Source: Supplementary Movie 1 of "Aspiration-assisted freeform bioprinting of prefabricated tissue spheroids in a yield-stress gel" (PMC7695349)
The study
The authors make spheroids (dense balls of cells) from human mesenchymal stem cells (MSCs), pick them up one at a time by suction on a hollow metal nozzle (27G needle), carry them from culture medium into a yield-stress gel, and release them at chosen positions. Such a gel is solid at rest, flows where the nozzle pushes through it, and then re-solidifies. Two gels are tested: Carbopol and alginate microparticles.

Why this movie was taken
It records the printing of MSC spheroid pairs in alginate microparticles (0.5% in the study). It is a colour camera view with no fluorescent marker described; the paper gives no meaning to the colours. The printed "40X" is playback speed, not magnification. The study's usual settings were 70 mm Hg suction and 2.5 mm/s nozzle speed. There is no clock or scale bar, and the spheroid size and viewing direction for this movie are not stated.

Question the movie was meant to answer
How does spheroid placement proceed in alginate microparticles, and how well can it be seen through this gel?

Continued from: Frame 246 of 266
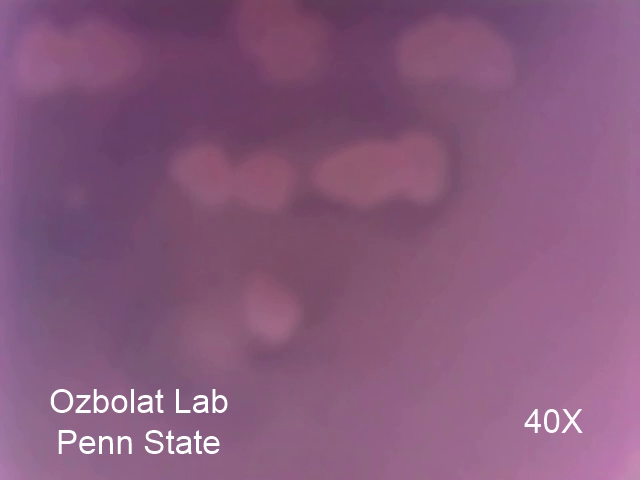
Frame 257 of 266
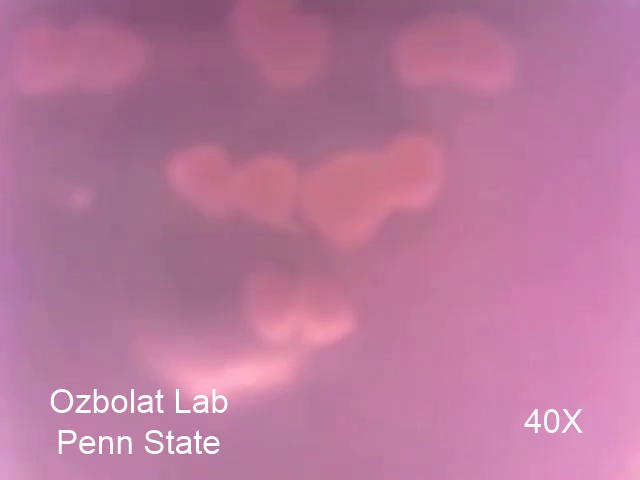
The sixth pair is now assembled, and here the nozzle's adjustment is directly visible. The blurred patch crosses the eleventh's lower edge and the twelfth MSC spheroid comes into focus on the far side with the tip, so the patch was the loaded nozzle. The twelfth first lies across a clear gap from the eleventh, with the tip on its outer side. The tip then moves inward by about half a spheroid length and the gap closes, so it is pushing the newcomer through locally yielded gel. After the tip leaves, two lobes remain together with notches above and below: pressed contact or slight overlap, with no evidence of fusion.

Yielding reaches well beyond the tip. During the push, the ninth spheroid swings toward the new pair, its lower bulge reaching about a third of its length farther, while the tenth largely keeps its place. This begins in dim light and persists in bright light, so grains dragged by the nozzle probably tilted or stretched it. A pointed wedge also appears under the eighth, which may be drawn-down tissue or disturbed gel.

A separate curved streak, dim at first along the load's route, ends glowing below the pair, more like disturbed gel or trapped medium. The top-row pairs stay put.

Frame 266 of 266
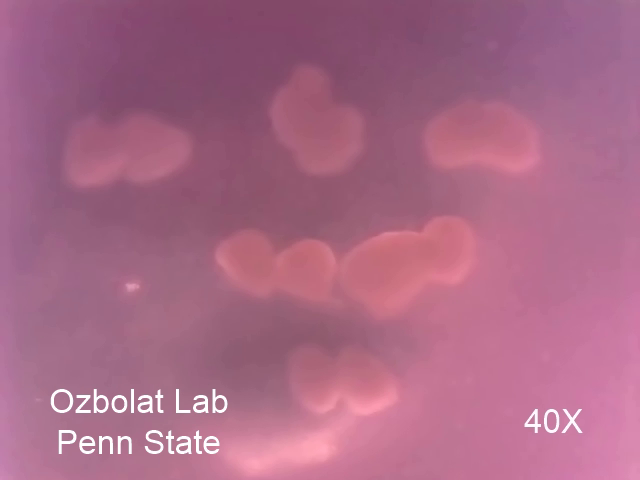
The gel is holding all six MSC spheroid pairs after printing, with no nozzle in view and no new spheroid. The whole array moves, turns slightly and shrinks by about 6% together while focus sharpens, so the camera was reframed and the tissues did not flow. Relative to one another the pairs keep their places, as expected if the alginate grains have jammed around them.

With better focus, notches and seams still separate the partners, most clearly in the fourth and sixth pairs, and a narrow gap divides the eighth spheroid from the ninth. They are neighbours, touching at most, and not yet fused. The ninth keeps its blunt lower bulge, with no visible recoil.

The eighth's body looks round, with a fainter wedge beneath it, so the wedge is probably disturbed gel or trapped medium, not stretched tissue.

Some of the earlier blur was therefore defocus, not scattering. This gel lets outlines and contacts be followed, but not cells or junctions.

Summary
The system joins cohesive MSC spheroids, carried one at a time by suction, with jammed alginate microparticles that yield around the nozzle and then hold what it leaves. Junctions, matrix and actomyosin tension, known from other spheroids, presumably kept each ball intact. With no clock, I give frame numbers. The bath looks empty at frame 1. A first spheroid is in place by frame 19 and has a partner by frame 37. Further pairs are assembled by frames 87, 130, 165, 219 and 257, making six pairs in three rows from twelve deliveries. Typically, a tip overlaps a pale body, withdraws and leaves it behind, then often returns to nudge, turn or press it (frames 53–54, 86–87, 105–107, 126, 141, 159–164, 180–185 and 214–215). Neighbours can be disturbed too: the ninth spheroid moves toward the eighth when the eleventh arrives (frames 231–235) and swings toward the sixth pair while the twelfth is pushed in (frames 252–257). At frame 266 the camera has been reframed, and notches or seams still mark most partners. Nothing shows fusion, which MSC spheroids in another self-healing gel completed over about four days (PMC7854667).

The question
The movie answers partly. It shows placement clearly in outline: deliver, release, withdraw, and usually adjust, repeated until six pairs stand in the gel. Away from the nozzle, released spheroids hold their positions in the image plane, and a small speck in the gel stays put from frame 62 to 261. Placement is not perfectly local, because nearby deliveries moved the ninth spheroid by about a tenth of its length and later swung its lower end about a third of its length, and the gel kept both changes. Visibility is enough to follow outlines, notches and the nearby tip, but approaching loads are blurred and cells cannot be seen. The sharper frame 266 shows that defocus contributed to the haze, so scattering cannot be isolated. The tip appears as a round spot without a shaft, so the camera probably looks along the nozzle and sinking would be movement in depth. The first pair's lower edge stays about equally sharp to frame 250, which is only weak evidence against sinking. True contact, placement accuracy, suction and viability remain untested. The paper's Carbopol movie is a side view with different lighting, so it is not a fair comparison of clarity.

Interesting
First, some spheroids keep shapes that handling seems to have given them. The seventh lengthens by about a tenth when the tip returns at frame 141 and keeps its taper to frame 266; the ninth gains a blunt bulge straight after a touch at frame 185 and keeps it. In other spheroids drawn into chip channels, tissue tongues sprang back within tens of seconds (PMC10045894), so lasting shapes here could mean flow within the tissue or confinement by jammed grains. I am moderately confident that handling contributes. Imaging each spheroid before, during and after suction, with and without myosin inhibition, would help separate these.

Second, the second pair has an extra upper knob at frame 266. The third spheroid was almost wholly in view before its partner came and showed no knob, and only one further delivery reached it. The knob is therefore more likely an end of one spheroid squeezed or turned during the push than a third unit, with low to moderate confidence. Differently labelled spheroids imaged in three dimensions would tell.

Third, streaks appear along or near the nozzle's routes, beginning with a patch under the second pair from about frame 76. It is dark while the nozzle is in the bath and pale at frames 91, 111, 130 and 145, always in the same place, and later streaks behave similarly. They are probably altered gel, such as unclosed tracks or carried-over medium, whose contrast depends on lighting; either could weaken support or change cell contact. Fluorescent grains and dye-labelled medium would test it.

